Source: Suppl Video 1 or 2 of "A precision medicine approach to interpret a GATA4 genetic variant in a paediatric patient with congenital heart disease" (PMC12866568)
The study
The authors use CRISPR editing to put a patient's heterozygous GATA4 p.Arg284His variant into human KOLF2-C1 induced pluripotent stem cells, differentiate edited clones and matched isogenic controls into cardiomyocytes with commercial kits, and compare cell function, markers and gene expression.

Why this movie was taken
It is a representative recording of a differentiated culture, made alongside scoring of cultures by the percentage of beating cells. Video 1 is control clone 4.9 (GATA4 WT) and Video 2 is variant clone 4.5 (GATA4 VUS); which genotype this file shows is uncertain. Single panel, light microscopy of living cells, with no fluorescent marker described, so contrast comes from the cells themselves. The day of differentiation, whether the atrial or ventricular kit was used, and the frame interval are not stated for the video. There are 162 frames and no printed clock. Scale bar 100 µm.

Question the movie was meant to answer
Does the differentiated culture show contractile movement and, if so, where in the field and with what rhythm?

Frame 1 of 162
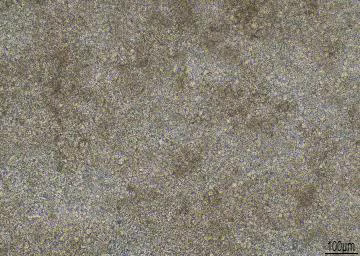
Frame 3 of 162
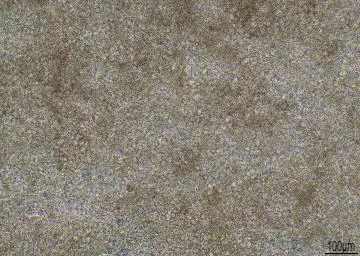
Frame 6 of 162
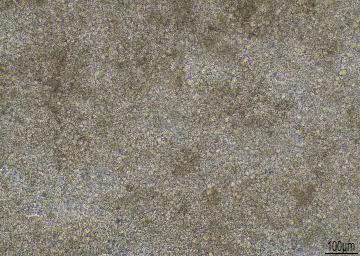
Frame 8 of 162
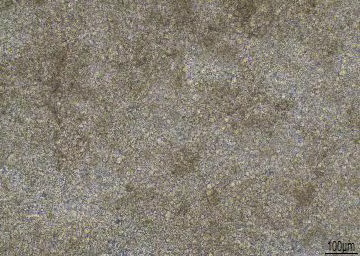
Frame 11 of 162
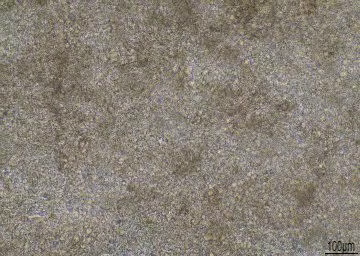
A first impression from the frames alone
The sheet is carried far more than it is shortened. The notes record that most cells move about 6 µm per beat, while the distance between the band and the compact spot changes only by about 3 µm each way. Judged from the scale bar, these landmarks are roughly three quarters of a millimetre apart, so the net strain between them is well under 1 percent. Unloaded cardiomyocytes generally shorten by several percent or more. The layer therefore moves mostly as a carpet. It may be hauled by stronger contraction at or beyond the compact-spot border, or its cells may contract against each other with little net shortening. This bears on the study: scoring the percentage of beating cells by eye could count passively dragged cells as beating, in either genotype. Local strains could be larger and cancel over this long baseline, so the passive reading is an inference.

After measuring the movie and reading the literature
Beating heart-cell sheet shifts more than it shrinks
In this film of a beating sheet of lab-grown heart cells, each beat slides the field about 6 µm while its overall length changes by only about half a percent, yet small patches inside it shorten and stretch by about 2 percent or more, which fits cells pulling against one another better than a sheet simply dragged from outside the view.

What cannot be settled first: nothing here images calcium or voltage, and the sheet was not cut, so no film can say which patches contract actively. What can be settled is how the sheet moves.

The first reader's observation is right. In 16 of 16 beats the field shifts by 5.0-5.6 µm on average, and one translation accounts for 89% of squared displacement at peak. The dense band and the lower-right spot, 795 µm apart, separate by 2.6-4.2 µm and then approach by 2.1-3.3 µm in every beat, about half a percent or less each way.

The idea that most cells are passengers is less well supported. As the reader warned, local strain partly cancels over that baseline. At the finest scale tracked, half the field shortens by at least 1.9% along its most compressed axis, beside comparable stretch. Maps from odd and even beats agree (r about 0.95), and resting frames give a tenth of the strain. Known imposed strains were recovered, with loss at the shortest wavelengths.

To test hauling from outside the view, I let measured edge motion drive a uniform elastic sheet. At peak it did worse than a constant in 10 of 16 beats and never explained more than 30% of the interior; anchoring made it worse. A synthetic passive sheet was explained at 98-99%. The spot also moves less than the band in 16 of 16 peaks. Three-quarters of the field is stretched before it shortens.

Several results go the other way. In relaxation the passive model explains 37-59%. A test for fixed contracting patches failed when repeated on independent beats (r from 0.45 down to -0.02), and I have withdrawn that argument. Fine and medium texture agree only moderately on areal strain (r = 0.62), so parallax between layers may contribute; their mean shifts agree within 0.08 px. Uneven passive stiffness was not modelled. Some dragged cells remain possible.

The other clone's movie agrees: mostly shared motion, half a percent net areal shortening, local strains near 2%, and passive-model failure in 8 of 8 beats sampled. Repeated and slowed frames rule out a genotype comparison.

The paper measures no motion; it scores beating by eye and reports about 95% troponin-positive cells, with all figures checked. Mutual shortening and stretching on rigid dishes is already described (PMC9299844). What remains is a quantified instance, and a reminder that moving is not shortening.

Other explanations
A. Passive carpet hauled from at or beyond the compact-spot border: about 12% as the main account. For: 89% shared translation, motion toward lower right, onset at the bottom, partial passive fit in relaxation. Against: uniform passive model fails in 16 of 16 beats (10 of 16 worse than a constant at peak); spot moves less than band in 16 of 16; pre-stretch then shortening. Uneven passive stiffness untested; dragging of individual cells not excluded.
B. Parallax between cell layers: about 10% as the source of much local strain. Partly tested: fine, mid and coarse texture give the same mean shift within 0.08 px, but local fine-mid displacements differ by 0.8 µm rms and areal strain r is 0.62; the coarse band is too noisy to judge (control sd 0.35 px).
C. Stage, dish or focus motion: about 5%. For: shared translation, no fixed reference in the field. Against: onset delayed by about 2 frames across the field (plane R2 0.87), direction rotates within a beat, strain repeats.
D. Registration noise or codec: about 3%. Against: rest null, split-half maps, synthetic controls.

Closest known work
PMC9299844 (opened, passages) is nearest: hiPSC-CM monolayers on rigid plastic or glass show multiphasic local motion despite uniform action potentials; in their model cells shorten while neighbours stretch on rigid but not soft substrate. Same: the mechanism proposed here. What is left: a measured translation-versus-strain budget and a passive-sheet comparison in one field each of two movies; no new mechanism.
PMC7511828 (opened, passages): motion vectors in hiPSC-CM sheets; disorganised contraction makes net movement less, and a central region "may be passively stretched". Differs: velocity and pacing, no strain map in passages read.
PMC6895104 (opened, passages): image correlation of beating cardiomyocytes, strain up to about 10%, contraction defined by a displacement threshold. Differs: does not, in passages read, ask whether moving regions are dragged.
PMC8886216 (opened, passages): mutual constraint discussed, no strain measurement in passages read.
PMC13574337 (abstract opening only): sarcomere heterogeneity on stiff gels.

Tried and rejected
Dropped after a stricter check: the claim that fine strain keeps its sign while coarse strain reverses. It came from folded data sharing beats and reference (r = 0.55); with independent beats r is 0.45, 0.11 and -0.02 depending on spacing. Corrected: the slowed beat in the other movie is about four, not five, times slower.
Passive edge-driven sheet, nu 0.2-0.45, several margins, with and without anchoring: fails. Noise as the source of strain: rejected. A check (first tracking run) returned nothing and was replaced. The first-component split comparison in the other movie is not comparable in phase (r about 0.55). Coarse-texture parallax comparison is uninformative because its control is noisy. No genotype comparison: file identity and clocks are uncertain. Single-frame mean areal strain at the nominal peak varies from -0.17 to -0.75% among beats; I attribute this to where the frame falls within a period of 9.575 frames, an inference.

